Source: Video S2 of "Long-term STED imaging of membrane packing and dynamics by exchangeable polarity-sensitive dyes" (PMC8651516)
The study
The authors characterise NR4A, a Nile red-based fluorescent dye designed to label the plasma membrane. It binds membranes transiently and exchanges with dye in the medium. They test it in model membranes and living cells with confocal and STED microscopy.

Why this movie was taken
It follows the dye in live cells by ordinary confocal imaging, without the STED laser. The cells are probably C2BBe1 human enterocytes, the line used for this test, although the text also cites this movie when discussing Ptk2 cells. They are untreated apart from the dye, which stays in the medium, at room temperature. Single greyscale panel: brightness reports NR4A fluorescence, which is much stronger in membranes than in water. The methods give 1 frame per minute for 1 h; the printed clock (apparently min:s) ends at 60:00. A scale bar is drawn but its length is not stated. The movie opens with a title card.

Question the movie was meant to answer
Where in the cells is the dye signal, and does its distribution or the appearance of the cells change over the recording?

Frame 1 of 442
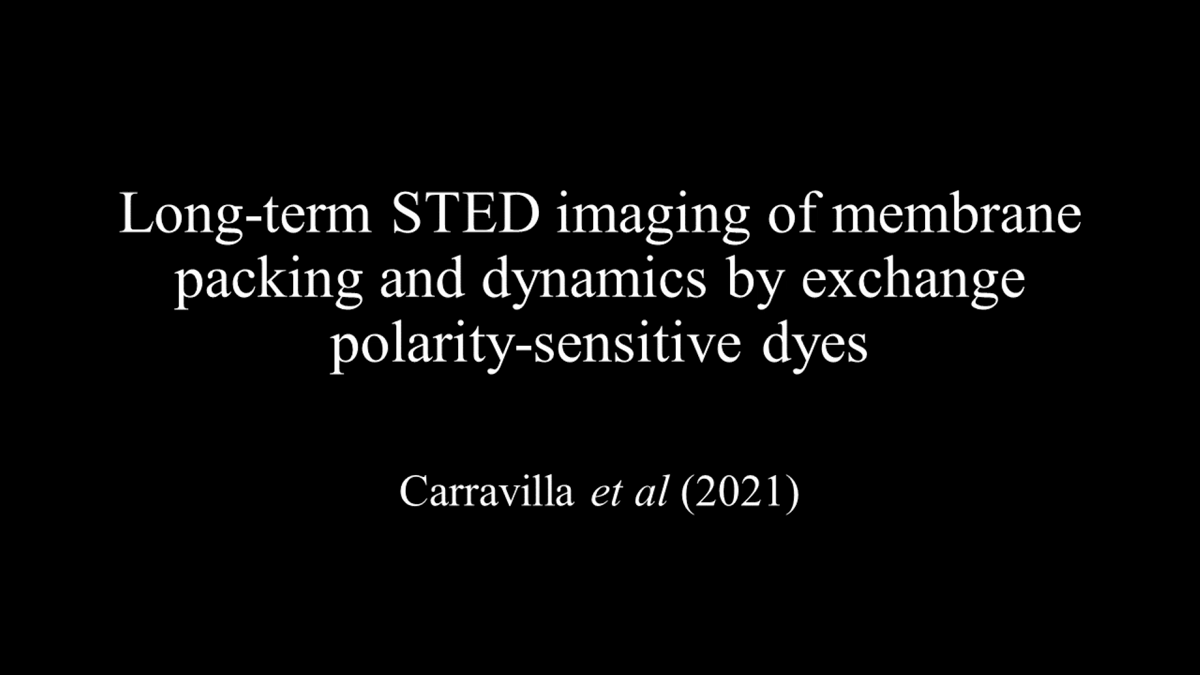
The system is a living cell whose plasma membrane is coloured by a dye that never binds for good. The cells are probably C2BBe1 enterocytes, a human intestinal line known to form polarised sheets, with actin-cored microvilli on the apical face and neighbours sealed by junctions along their lateral membranes. NR4A inserts briefly into the outer lipid leaflet, fluoresces strongly in that apolar setting, then leaves and is replaced from the medium, where it is nearly dark. Exchange should therefore replenish bleached molecules and keep the surface lit.

The cell is not a passive support, though. Plasma membranes are continually endocytosed and recycled, so dye could be carried inward on vesicles, or could cross the bilayer and reach internal membranes; either would build up intracellular signal over an hour. The recording asks whether NR4A stays at the surface, and whether the cells keep their shape and contacts under dye, repeated illumination and room temperature, which is expected to slow membrane traffic in mammalian cells.

The opening frame is only the title card and shows no cells, so the starting dye distribution and the cells' condition cannot yet be judged. The first cell image will have to serve as the baseline.

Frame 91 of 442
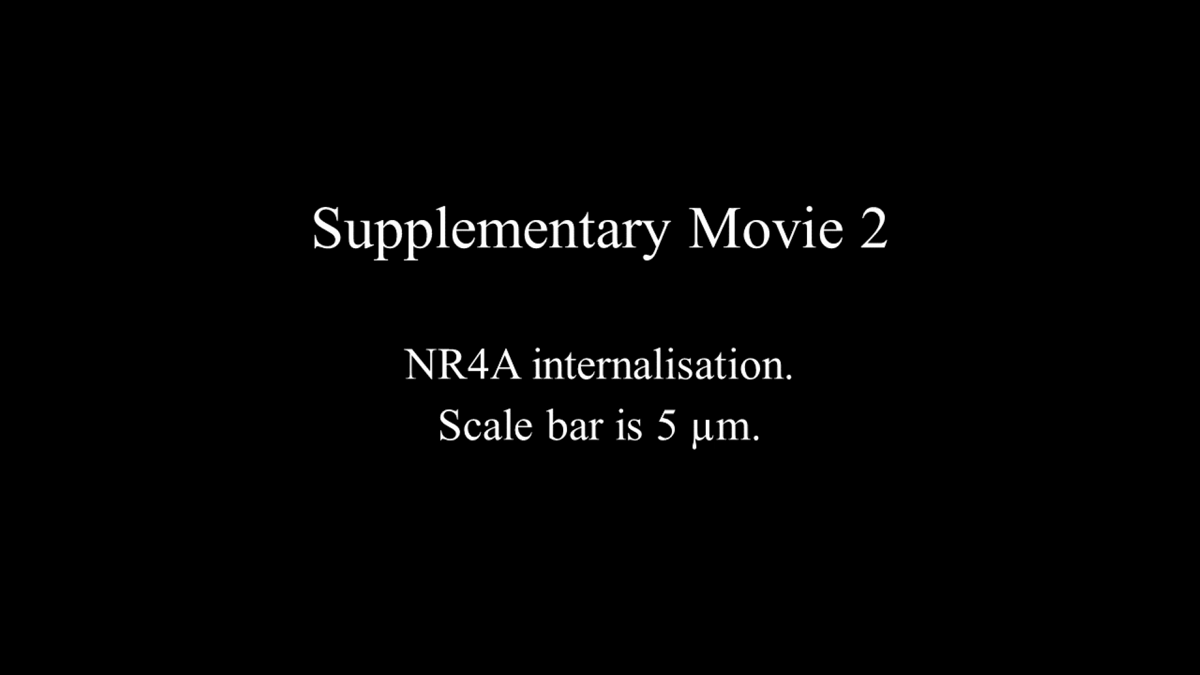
The cells have still not appeared, so nothing can yet be said about where NR4A sits or how they tolerate it. This second title card does name the process under test, "NR4A internalisation", which is the movement of dye from the plasma membrane to membranes inside the cell. The title states the topic, not the outcome, and does not show that internalisation occurs.

The card also gives the scale bar as 5 µm, which settles the length left open in the background. Single endocytic vesicles, typically about 0.1 µm across, would be below confocal resolution and could appear only as blurred spots, whereas larger endosomes or clusters might be distinguishable. If dye enters by endocytosis, the signal should probably begin as separate puncta near the surface; if it crosses the bilayer, a more diffuse or reticular rise across internal membranes would be more likely.

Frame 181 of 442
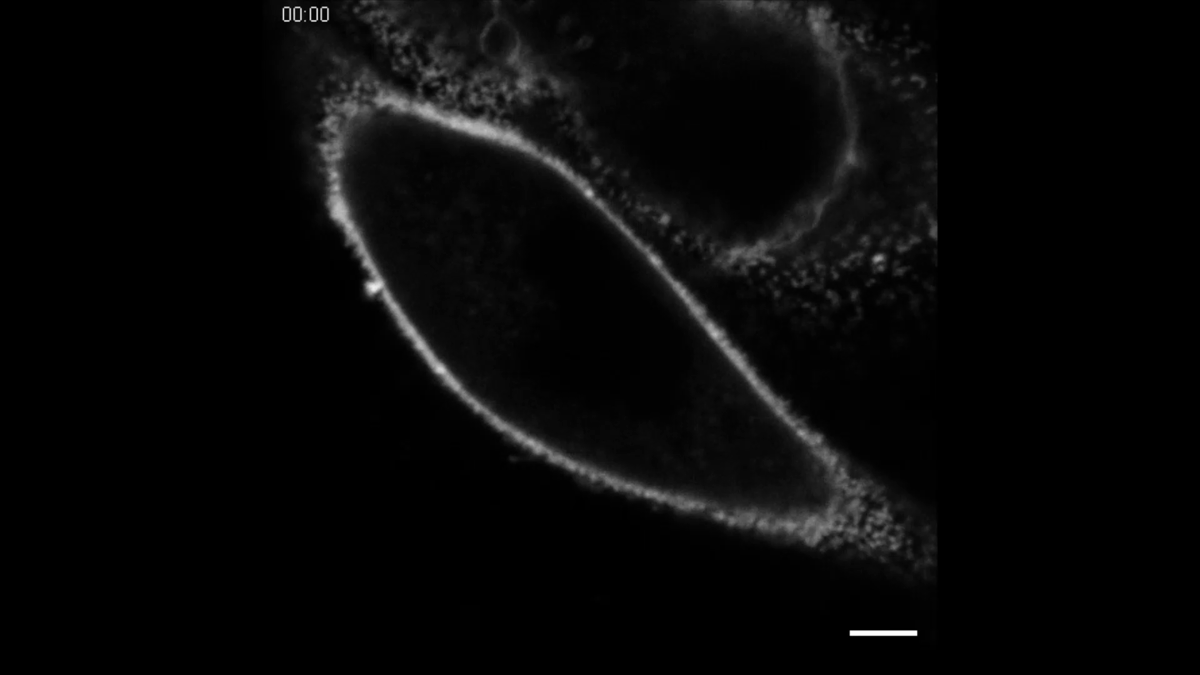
The cells now appear at clock 00:00, and at this baseline NR4A is concentrated at the plasma membrane. A nearly continuous bright rim encloses a spindle-shaped cell about 50 µm long, whose interior is almost dark with no nuclear envelope or ER picked out. The dye has therefore loaded the accessible surface but little internal membrane; faint cytoplasmic speckle could be early uptake or out-of-focus light.

The rim carries a fuzzy outer fringe that breaks into dense dots at the cell's ends and over adjoining surfaces. These are probably microvilli, cut lengthwise along the rim and end-on where the optical section grazes sloping membrane, which would fit enterocytes. Dots alone could be mistaken for endosomes, so puncta count as uptake only if they appear inside the rim. A second, dimmer cell lies alongside, and the small ring near it, about 3 µm across, may be a bleb or vesicle.

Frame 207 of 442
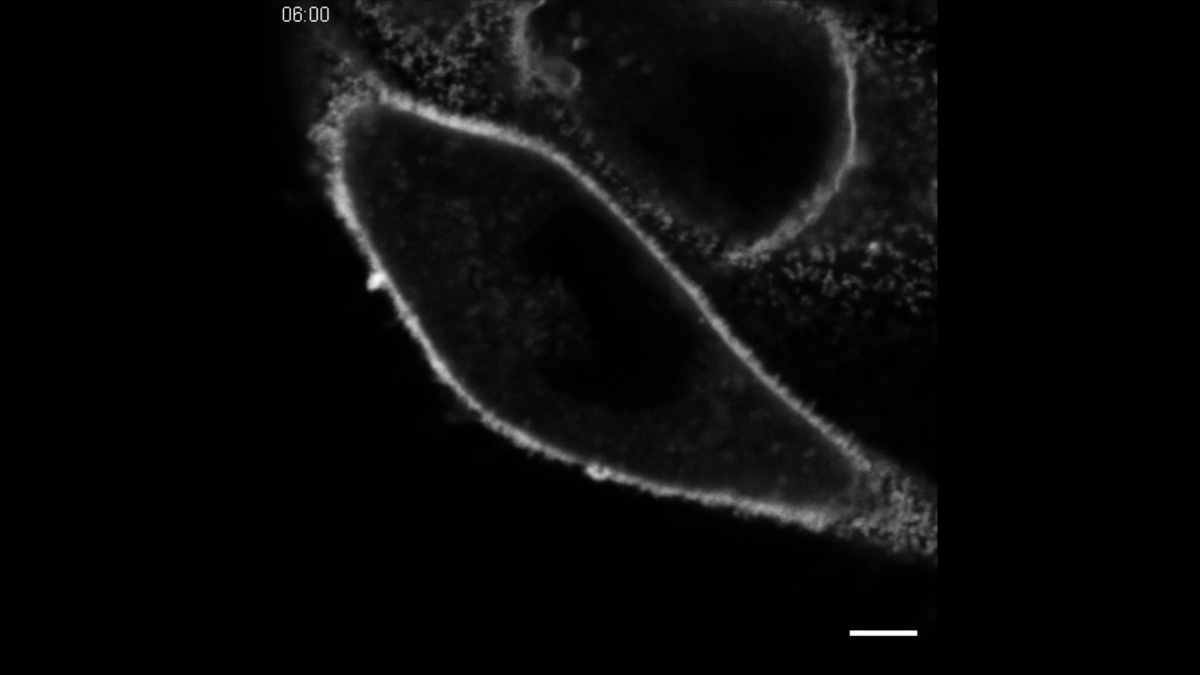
A small amount of NR4A is now reaching membranes inside the cell, while most stays at the plasma membrane. The cytoplasm brightens steadily from the first minute, rising from about 10% to 15% of the rim's signal by 06:00, as a fine, granular haze with a few faint puncta, strongest where the cytoplasm indents the nucleus. The nucleus stands out as a dark, membrane-poor space without a bright envelope. Endosomes gathering near the nucleus, or dye that crossed the bilayer into ER and Golgi, could both explain this; the grain is too fine to decide. A slight focus shift, suggested by the neighbour's sharper rim, may contribute.

The surface keeps its label, as continuous dye exchange would predict, and remains active. Short spikes, probably microvilli, stand out on the rim, and a ring-like protrusion about 1 µm across appears on the free margin by 03:00, then persists as a compact bump, perhaps a small bleb or membrane fold. The neighbour's hanging ring gives way between 02:00 and 04:00 to a swollen, multi-ring bulge about 3 µm across, probably a larger bleb. Both sit at the surface, so neither is evidence of uptake.

The cell body also begins to shift: its border facing the neighbour advances by about 0.6 µm while the free margin draws in by a similar amount, more toward the tapered end. The cell has not rounded up.

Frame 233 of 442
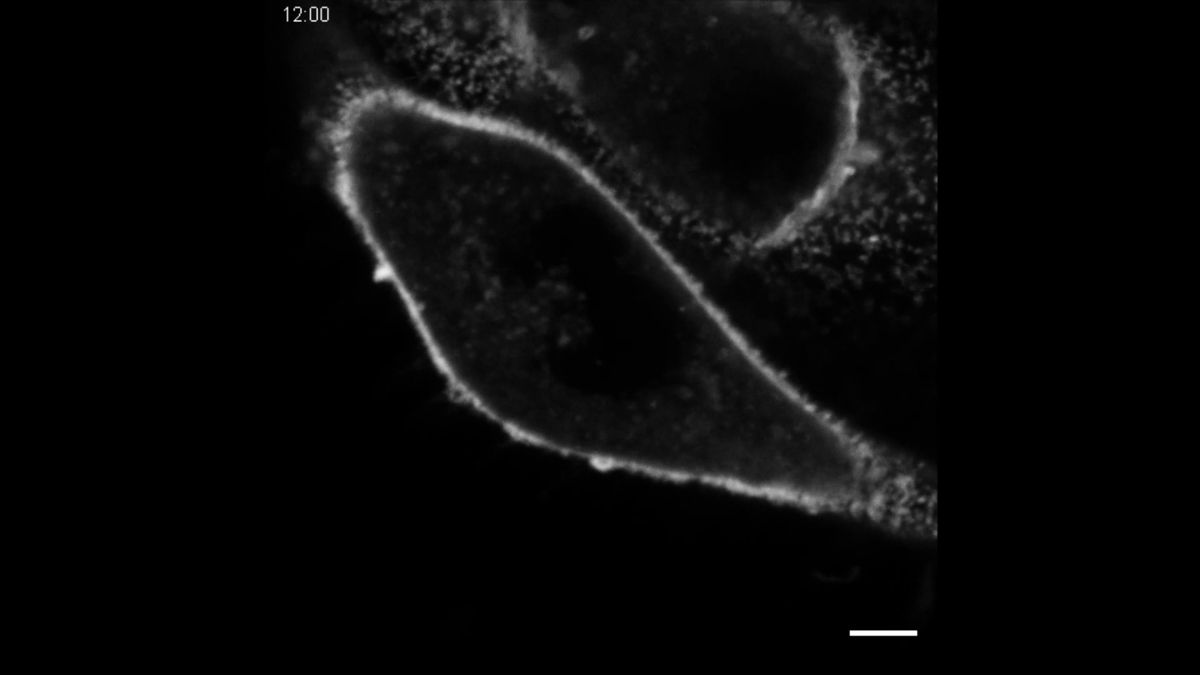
NR4A is slowly accumulating inside the cell, and it is becoming more punctate than diffuse. The patch beside the nucleus resolves into brighter grains by 12:00, with scattered dots elsewhere in the cytoplasm, while the nucleus stays dark and no envelope appears. Separate puncta gathering next to the nucleus favour endocytosis, with endosomes carried inward, probably along microtubules toward a recycling or Golgi region. Dye crossing the bilayer is not excluded, but would be expected to light ER and nuclear envelope more evenly. The plasma membrane still dominates, as replenishment from the medium would allow.

The cell's free margin draws inward by roughly 1 µm and becomes bumpier, with a new small ring-like bulge by 12:00. Very faint threads outside this edge could be filopodia or retraction fibres, so mild retraction is plausible. However, the neighbour's rim also broadens and its ring-shaped protrusion fades from view, so a changing focal plane may account for part of this. The cell has not rounded up.

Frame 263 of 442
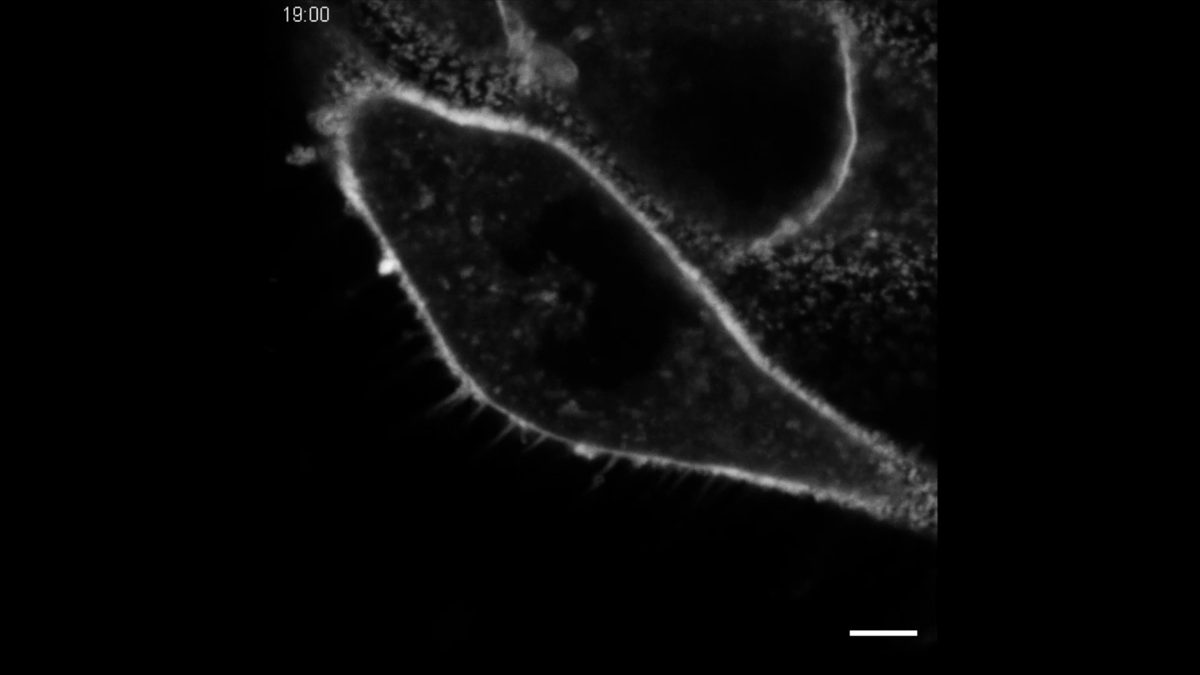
The cell is probably retracting its free margin while NR4A keeps entering by what looks like endocytosis. From about 14:00–15:00, thin spikes up to roughly 3–4 µm long stand out from this edge, where only faint threads were visible before, and the edge itself draws inward by about 0.7–0.8 µm. Their emergence as the margin withdraws favours retraction fibres, membrane tethers left on the substrate, over newly extended filopodia. A focus excursion alone explains them poorly: the dotted surface beside the neighbour's rim, prominent around 12:00, returns by 16:00–19:00 to the smoother look it had at 06:00, when no such spikes were seen. Meanwhile the border facing the neighbour advances by about 0.6 µm, so the cell body is shifting toward the neighbour as well as letting go of the open side.

A lobed cluster of small rings, about 2 µm across, appears at 14:00 beside the blunt end, separated from the rim by a dark gap. It could be shed vesicles, a vesicle cluster on an unseen fibre, as migrating cells are known to leave (PMC9786993), or the tip of a bleb whose neck lies outside the section, so it cannot be counted as a bulge of this rim. The neighbour's earlier bulge, blurred around 12:00, is again clear as a filled dome about 3 µm across, so it is not new.

Inside, the puncta become brighter and more distinct, especially beside the nucleus, which remains dark without an envelope, strengthening the endosome interpretation. The surface label still dominates.

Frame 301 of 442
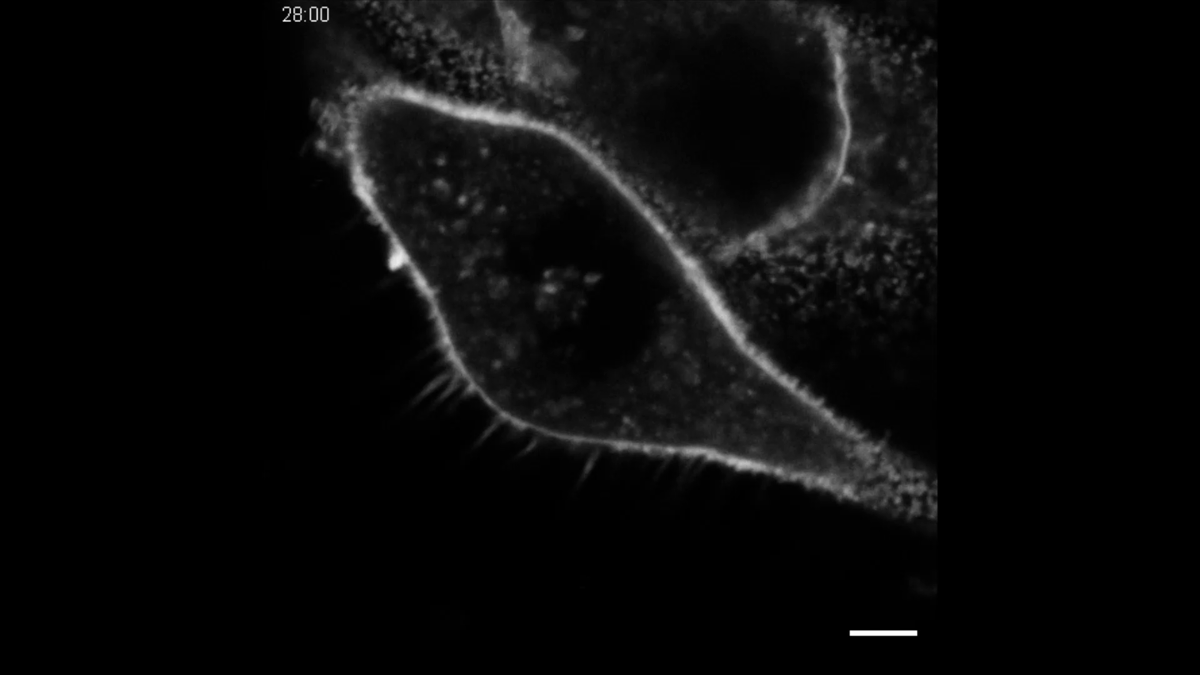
The cell keeps moving NR4A-labelled membrane into discrete compartments. From 19:00 to 28:00 the cytoplasmic puncta grow brighter and easier to separate, and a few near the blunt end look like rings up to about 1 µm across, a size that fits enlarged endosomes or clusters rather than single vesicles. The scattered puncta rearrange from minute to minute, too far to follow individually, so transport is likely but not tracked. By contrast, the group at the nucleus stays put in what looks like an indentation and sharpens into several bright bodies, probably recycling or late endosomes, possibly with Golgi. The nuclear envelope remains unlit, so broad dye leakage across internal membranes still looks unlikely.

The free margin withdraws by roughly another 0.6–0.8 µm while the spikes outside it persist and lengthen to about 4–5 µm, strengthening the retraction-fibre reading. The border facing the neighbour advances by about 0.5 µm. At the blunt end the plasma membrane throws out larger folds: from about 22:00 loops grow from the rim itself, and by 25:00–28:00 they reach 2–3 µm out with a thin finger beside them, probably slack membrane or blebs as this end retracts. The detached ring cluster goes dim after 20:00, leaving the focal plane or drifting off. The neighbour's dome dims but persists. The plasma membrane remains the brightest structure.

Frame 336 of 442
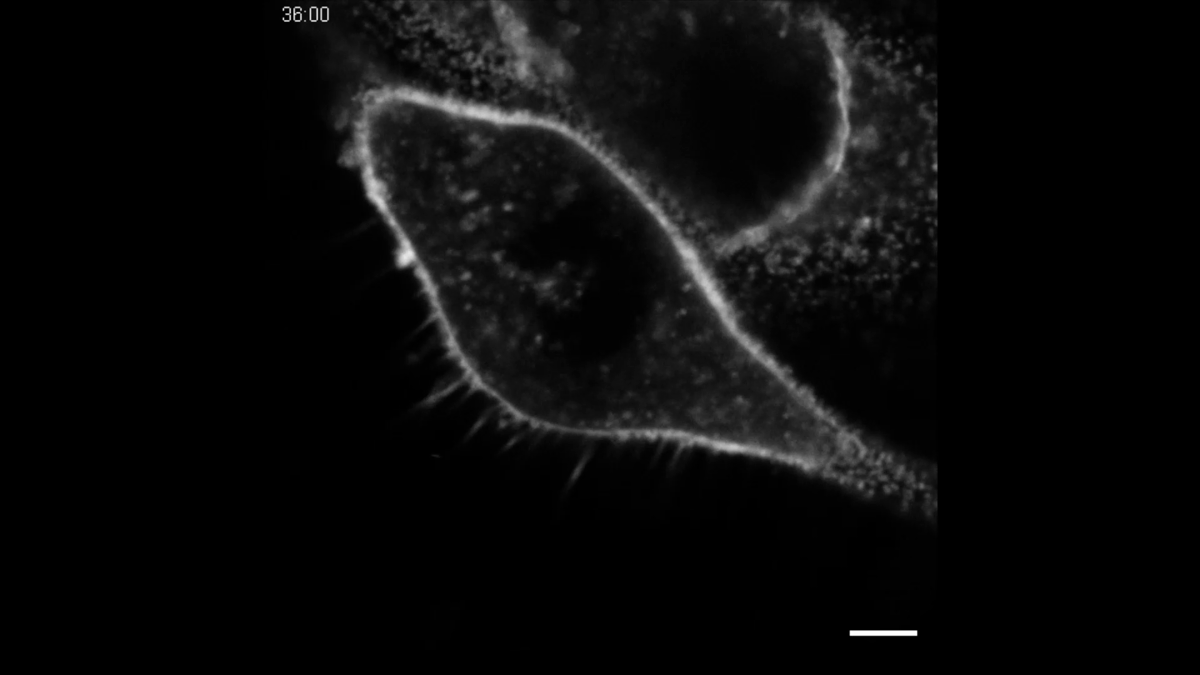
The cell keeps retracting from its open side while moving up against its neighbour, and endocytosed NR4A now looks spread over more compartments. From 28:00 to 36:00 the free margin and blunt end draw in by another 0.5–0.8 µm, while the neighbour-facing border advances by about 0.5 µm, until the dark gap between the two rims has almost closed at the nearest point. A comparable shift on both sides fits a cell body pulled or crawling toward the neighbour better than even contraction. The spikes keep roughly their positions outside the margin and reach about 4.5–5 µm, as expected if adhesive tethers stay put while contractile cortex pulls the cell body away. At the tapered end, the rims close several micrometres nearer the cell body, leaving more dotted surface beyond. The tail is probably thinning, so the section grazes its microvilli, though a focus drift could do the same.

Inside, the compact group beside the nucleus loosens and its brightest bodies dim. Endosomes may be dispersing or leaving focus. Other puncta persist toward the blunt end, and the nucleus stays dark without a lit envelope. The loops at the blunt end draw back, leaving a round, bleb-like bulge about 1 µm across from about 32:00 that is still present at 36:00, so surface bulging continues on a small scale. The plasma membrane still carries the strongest label.

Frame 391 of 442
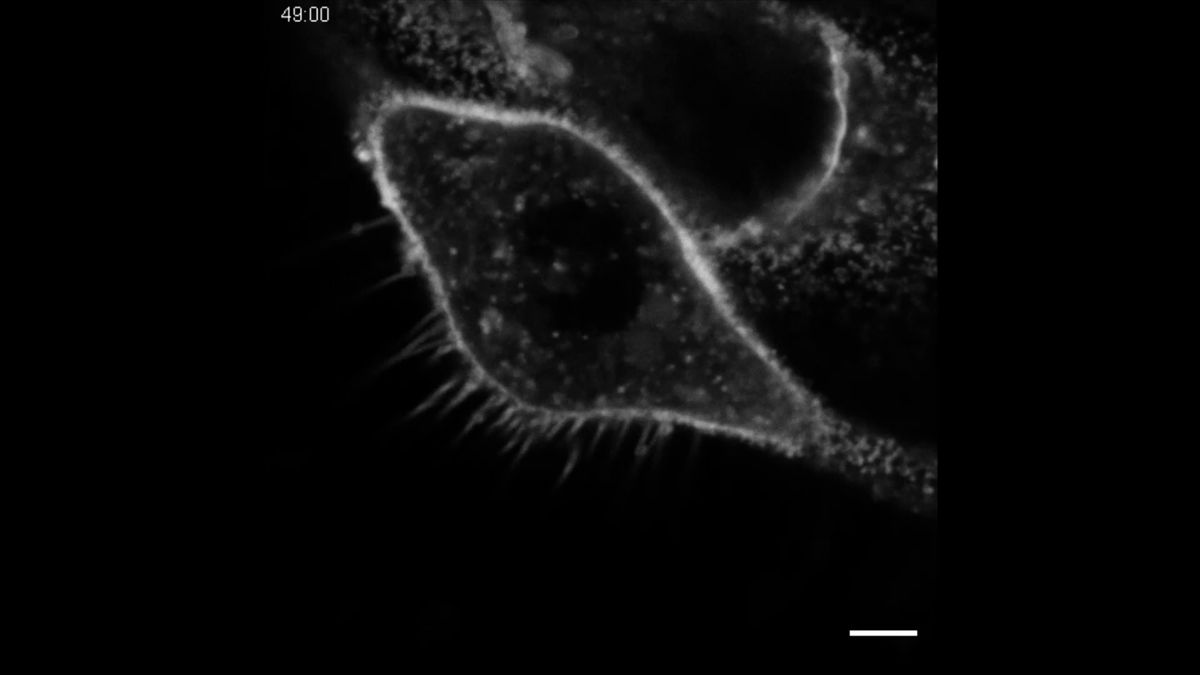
The cell continues to withdraw its free margin and leaves more of its surface behind as membrane tethers. From 36:00 to 49:00 the blunt end and free side move in by another 0.6–1.3 µm, most along the margin toward the tail, while the neighbour-facing border still advances by about 0.4 µm but more slowly, now lying against the neighbour's rim, which may be resisting it. The spikes become denser and reach about 6 µm, as retraction fibres should when their tips stay attached; some carry small beads, probably membrane swellings. The rims at the tapered end now meet several micrometres closer to the nucleus, so the tail is probably thinning, although a focus drift would add to both effects.

Endocytosed NR4A remains in scattered puncta, with a ring-like cluster about 1.5 µm across near the free margin by 49:00, perhaps grouped or enlarged endosomes. The group at the nuclear indentation dwindles to a few spots. Two smooth, rounded patches, each about 2–3 µm across, emerge on the tail side of the nucleus from about 38:00 and brighten by roughly 30% by 49:00, faster than the surrounding cytoplasm. They could be ER, Golgi or another compartment coming into the section as the nucleus recedes, so limited non-vesicular dye entry remains possible. The nucleus stays dark, without a bright envelope, and the plasma membrane still dominates.

